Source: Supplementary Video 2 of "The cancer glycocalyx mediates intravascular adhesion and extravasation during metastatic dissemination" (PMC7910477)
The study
The authors grow perfusable human microvascular networks in fibrin gel inside microfluidic devices, from umbilical vein endothelial cells (HUVEC) and lung fibroblasts, perfuse tumor cells through them, and test what the glycocalyx (the sugar-rich cell-surface coat) of each cell type does in tumor cell arrest, adhesion and exit from vessels.

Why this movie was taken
It follows tumor cells over hours after they have been perfused into the networks and have arrested. Green is GFP in the endothelial cells forming the vessels; red marks the tumor cells, which the text indicates are MDA-MB-231 human breast cancer cells. The fibroblasts are not described as labelled. No enzyme or antibody treatment is stated for this movie; it is probably untreated, but this is unsure. Single panel. Frames are 30 min apart; with 30 frames this would span about 14.5 h, but no clock is printed and the time after perfusion of the first frame is not given. Printed scale bar 100 µm.

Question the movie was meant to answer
What do individual tumor cells do over time after arrest, in position, movement and location relative to the vessels?

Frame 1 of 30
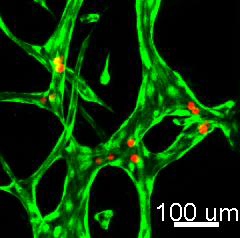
HUVECs in this gel have joined into branched, interconnected tubes, their GFP brightest along the vessel edges, where the wall is seen edge-on, and in thickened cell bodies. A few isolated endothelial cells remain in the fibrin outside the network. Unlabelled fibroblasts presumably share the gel, and in such co-cultures they supply growth factors and matrix that stabilise the vessels. Flow carries tumor cells in; a cell stops either because the lumen is too narrow or because its surface adheres to endothelium. The glycocalyx on both cells could hinder that contact as a bulky layer or promote it by offering ligands such as hyaluronan. To leave, a cell must then cross endothelial junctions and basement membrane.

About ten tumor cells or fragments lie within the vessel outlines, singly or in pairs, several near branch points. The larger ones are compact and rounded, roughly 15–20 µm across, with no visible protrusions, as expected of cells that have not yet spread or begun to cross. Those in the broad central junction are much narrower than the vessel, so adhesion probably holds them, although lumen depth is unknown. The smaller, dimmer bodies may be debris or cells at another depth. Overlap with GFP cannot by itself separate cells inside the lumen from cells above or below it.

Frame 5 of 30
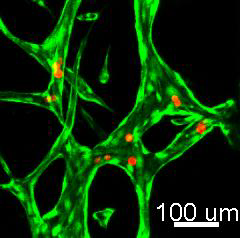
Some arrested tumor cells are moving within the network rather than staying where they stopped. The pair near the right-hand junction travels about 40 µm in two hours toward the broader part of the vessel, mostly in the middle hour, and stays together. That is roughly 0.3 µm/min, far slower than detached cells swept by flow and plausible for crawling on the wall. Nearby endothelial bodies hold their positions, so the whole vessel has not shifted, but endothelium along the adjacent loop edge thickens and shifts the same way and could be carrying the pair.

The two central cells separate by about 15 µm while staying round, whereas the large cell beside the junction barely moves; a small dim tumor signal sits against it. In the narrow left vessel, the upper tumor cluster slides about 10 µm down and becomes more drawn out along the vessel axis, perhaps from spreading or confinement. Two small tumor bodies at the mouth of the side branch below it come into contact. Adhesion therefore seems to allow movement in some cells. All remain within vessel outlines, so exit is not evident, although a cell above or below the lumen could look the same.

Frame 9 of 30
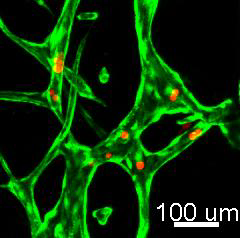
The large tumor cell in the lower branch beside the right-hand junction has probably divided. It stays a single round body about 21 µm across for the first hour, then becomes two similar bodies of about 16 µm, close to half the volume each, which end up side by side along the vessel axis. Without a chromosome label, two overlapping cells sliding apart remain possible.

The dim tumor signal that sat against this cell moves to the base of the endothelial finger and then lies in the matrix gap beyond the GFP outline. This is the first candidate for exit. Tumor cells in the lumens lie over endothelial GFP, whereas this one has almost none over or under it, which favours a position in the matrix if the image collapses the full depth; its dimness still fits a fragment.

The upper pair pivots by roughly 50° while the adjacent endothelial body stays put, which weakens passive carriage by the wall and favours movement on it. The small left pair also swings round, from pointing along the side branch toward the axis of the main vessel. The lower central cell moves about 20 µm, mostly in the first hour, then stops beside an endothelial body. Endothelium remodels too: an isolated cell in the gel loses its long process.

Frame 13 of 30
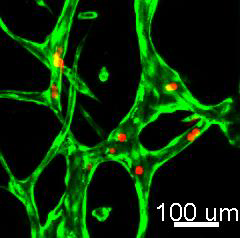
Tumor cells are now diverging: some stay round in the lumen, while others change shape. The dim candidate for exit, in the matrix gap by the endothelial finger, rounds up, draws out into two lobes, then lies along the finger, about 25–30 µm nearer the junction. While in the gap it has almost no endothelial GFP over it. This shape change and travel make an inert fragment less likely; it is probably a motile cell outside the vessel using the endothelial sprout as a track, although without depth views that is not proven.

In the narrow left vessel, the upper cluster lengthens and sends a thin process along the wall from about the midpoint onward, its edge beginning to reach the outer side of the GFP outline. This suggests spreading on endothelium or early probing through the wall, but no cell body is clearly outside. The lower pair finishes aligning with the vessel.

The presumed daughters stay together as two bodies, consistent with division. The upper right pair turns further and moves roughly 20 µm, mainly early, without separating. The lower central cell leaves its endothelial neighbour, drifting about 11 µm while round, so its stop was temporary. Endothelium also thickens along the loop edge toward the junction.

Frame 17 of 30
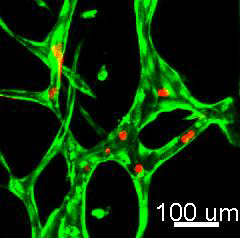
The tumor cell cluster in the narrow left vessel is now polarised rather than round. Its bulk moves roughly 20 µm up the vessel while a process below it lengthens along the wall, giving an outline nearly 80 µm long. This could be one cell with a tail or several overlapping cells, but it favours active spreading or crawling on endothelium. The outer rim of the process has little GFP over it, so part of it may already be passing the wall. A second thin tumor signal comes into view on the neighbouring side branch, lying along the matrix side of its lower wall; it may be a cell that is already outside and crawling on the vessel surface, as MDA-MB-231 cells do on other HUVEC networks [PMC8331046].

The lower central cell instead moves about 15 µm up toward the junction in the first hour, then returns almost to where it was while staying round, so its attachment is probably loose. The upper right pair turns and travels over 20 µm, mainly late. The finger-associated cell fades at the sprout's base.

Endothelium is also changing: the broad lower vessel narrows by about a quarter and its wall becomes beaded, suggesting retraction, and the left vessel also thins slightly. Two hollow isolated HUVECs collapse into compact bodies, perhaps losing vacuoles or dying.

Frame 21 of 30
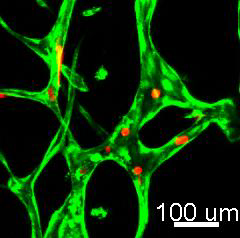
Two tumor cell behaviours now coexist: spreading along the wall and staying round. In the narrow left vessel, the cluster briefly resolves into a round body above a spindle lying along the wall, so at least two cells overlap here. The spindle ends about 80 µm long, implying strong adhesion and crawling; most of it overlaps the wall, while its outer rim reaches past the GFP edge. On the side branch, the thin tumor signal shifts away from the junction until most of it has left the field; the part still visible thickens, and lies mostly beyond the GFP outline of the lower wall, as expected of a cell migrating on the vessel's outer surface.

The lower central cell keeps a round body, and a thin tumor signal in the narrow branch below it becomes distinct, about 20 µm long; it may be a process of this cell or a separate thin cell. A round GFP-positive body circles from below the cell to its side and then largely disappears; it may be a loose endothelial cell or fragment. The upper pair merges into one rounded profile, probably overlapping in depth, while the presumed daughters move about 15 µm together toward the central junction.

Isolated HUVECs become ragged and the lower wall more granular, suggesting endothelial stress.

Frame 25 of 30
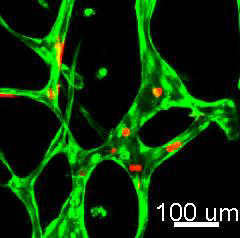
The lower central tumor cell has probably divided. It stays round, about 19 µm across, for the first hour, then becomes two bodies of about 14 µm, close to half the volume each, which end up touching. With the other presumed division, this suggests that arrested cells can round up for mitosis and remain viable in the vessel; the arrival of a second cell is less likely but not excluded. The thin signal in the branch below stays put and is now clearly detached, so it is probably another thin cell or a fragment.

The earlier presumed daughters travel roughly 22 µm further toward the central junction, still paired. In the left vessel, the tumor outline first stretches past 100 µm, then breaks: the upper part shortens to about 65 µm and hugs the outer wall, and a small piece stays near the former lower end, jutting past the GFP edge. On the side branch, the tumor cell comes back into view and stretches along the matrix side of the lower wall during the second hour. Both increasingly lie beyond the GFP edge, making them the strongest candidates for exit, though without depth views this is not proven.

One isolated HUVEC compacts into a smooth ball, another contracts to a rough clump and a third breaks into lobes; they are probably dying.

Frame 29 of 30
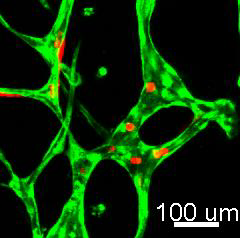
A tumor cell of the left vessel now appears to be passing to the outside of the wall, while round cells keep moving inside the network. A round body that stays over endothelial GFP separates from the spindle, and the spindle itself shifts outward: the share of tumor signal here with no GFP over it rises from about 6% to 21% in two hours, with no endothelial line beyond it. The small piece lower down lengthens along the wall until it almost rejoins the spindle. The side-branch cell extends about 10 µm toward the junction, largely on the matrix side of the GFP edge. Exit is therefore the likelier reading for both, although local retraction of endothelium could also uncover them.

The older presumed daughters travel about 33 µm down the branch into the edge of the central junction, still paired, and the newer pair shifts roughly 15 µm up into it, tilting and then levelling without separating. Both pairs staying joined supports division, and their slow, stepwise travel fits loose adhesion with crawling, though gentle flow or wall movement could contribute. The upper right rounded profile crosses about 18 µm of the lumen to the opposite wall.

The endothelial finger withdraws, leaving a smoother loop edge. Two isolated HUVECs look fragmented, favouring death over simple detachment, while another stays a smooth ball.

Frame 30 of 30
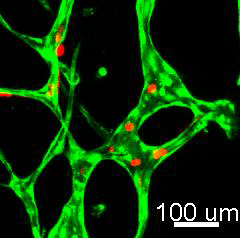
The wall-associated tumor cell of the left vessel rounds up on the outside of the endothelium. Its main body contracts within 30 min from a spindle roughly 50 µm long to a compact oval of about 19 by 28 µm, most of it beyond the GFP edge: endothelium lies on its vessel side, with none over it or around its far side. This is the clearest sign of exit in the movie, though endothelium pulling back from a cell in the wall is not excluded. A thin tumor signal remains along the wall below, separated by a gap; it may be a trailing process left behind or another cell. Spreading is therefore reversible, and detachment, a contractile migration step or mitotic rounding could each explain the rounding. Its neighbour, still overlapping endothelium, lengthens along the vessel axis, while the main part of the side-branch cell withdraws by about 25 µm, leaving only a faint trail along the outer wall.

The round cells and both presumed daughter pairs shift only a few micrometres, fitting stop-and-go movement. One isolated HUVEC fades further, consistent with death. At the movie's end, most tumor cells remain within vessel outlines; two lie mainly on or beyond the outer edge of the wall and have probably left, although without depth views this is not proven.

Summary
HUVECs lined branched tubes in which tumor cells lodged; many sat in lumens wider than themselves, so adhesion rather than trapping probably held them. Arrest was not an endpoint. By 2 h of movie time, some tumor cells moved tens of micrometres within the network, slowly and in steps, consistent with loose adhesion and crawling; flow or wall movement may have contributed. Two round cells became touching pairs of about half the volume each, at 3–3.5 h and 11–11.5 h, as expected of division.

From 5 h onward, tumor cells in the narrow left vessel elongated along the wall; their outline reached about 110 µm by 11 h, then broke up. From 12 h the spindle shifted past the GFP edge, and at 14–14.5 h it rounded up mostly outside it. Another cell entered the field at about 6.5 h already along the matrix side of the side-branch wall and crawled there. Round and spread behaviours thus coexisted, probably reflecting differences in adhesion, local wall or cell state. The endothelium changed too: the lower vessel narrowed, mainly at 4–8 h, the left vessel thinned from about 36 to 22 µm, the right-hand sprout withdrew, and isolated HUVECs compacted and fragmented.

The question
The movie largely answers this. Arrested tumor cells behave individually: the upper right pair moves about 80–95 µm net over 14.5 h relative to the tissue (frames 1, 9, 17, 25, 30), whereas the lower central cell wanders but ends, as a pair, only about 25 µm from its start. Most tumor cells stay within vessel outlines. At least one probably leaves: in the left vessel the share of tumor signal without GFP over it rises from none at first to 6% in frame 25, 21% in frame 29 and about a third in frame 30, while the round luminal cells stay almost entirely over GFP in those three frames. The side-branch cell (frames 19–30) and a dim cell in the matrix gap (frames 9–11) also lie beyond the GFP outline. A cell in the paper's Supplementary Video 3, described there as extravasating, takes the same form, flattened along the outer wall beside round cells inside. Depth views or a basement membrane marker would still be needed for proof, since retracting endothelium could uncover a cell, and this movie does not test the glycocalyx.

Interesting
1. Two tumor cells probably divided inside vessels, and the first pair travelled about 90 µm together over 10.5 h. Arrested cells may therefore proliferate before exit and move as small groups; elsewhere, arrested tumor cells were found either to proliferate inside vessels or to extravasate [PMC11136671]. I am fairly confident of division, less of active joint migration. A histone reporter, cadherin or integrin blockade, and tracer beads for flow would test this.

2. The probable exits happen by elongated cells that stay pressed to the outer wall rather than moving off into the gel. MDA-MB-231 cells also crawl on the surface of other HUVEC networks [PMC8331046], so adhesion to endothelium or its basement membrane may outlast exit. I am fairly confident of the position, not of what holds them. Confocal stacks with laminin staining, and integrin or CD44 blockade, would test this.

3. The broad lower vessel narrowed to about half its starting width while isolated HUVECs apparently died. Local regression, reduced perfusion or imaging stress could explain this, and narrowing could alter tumor cell confinement or expose cells at the wall. I am confident of the narrowing, not its cause. Tumor-free and less-illuminated controls, dextran perfusion and a caspase reporter would help.

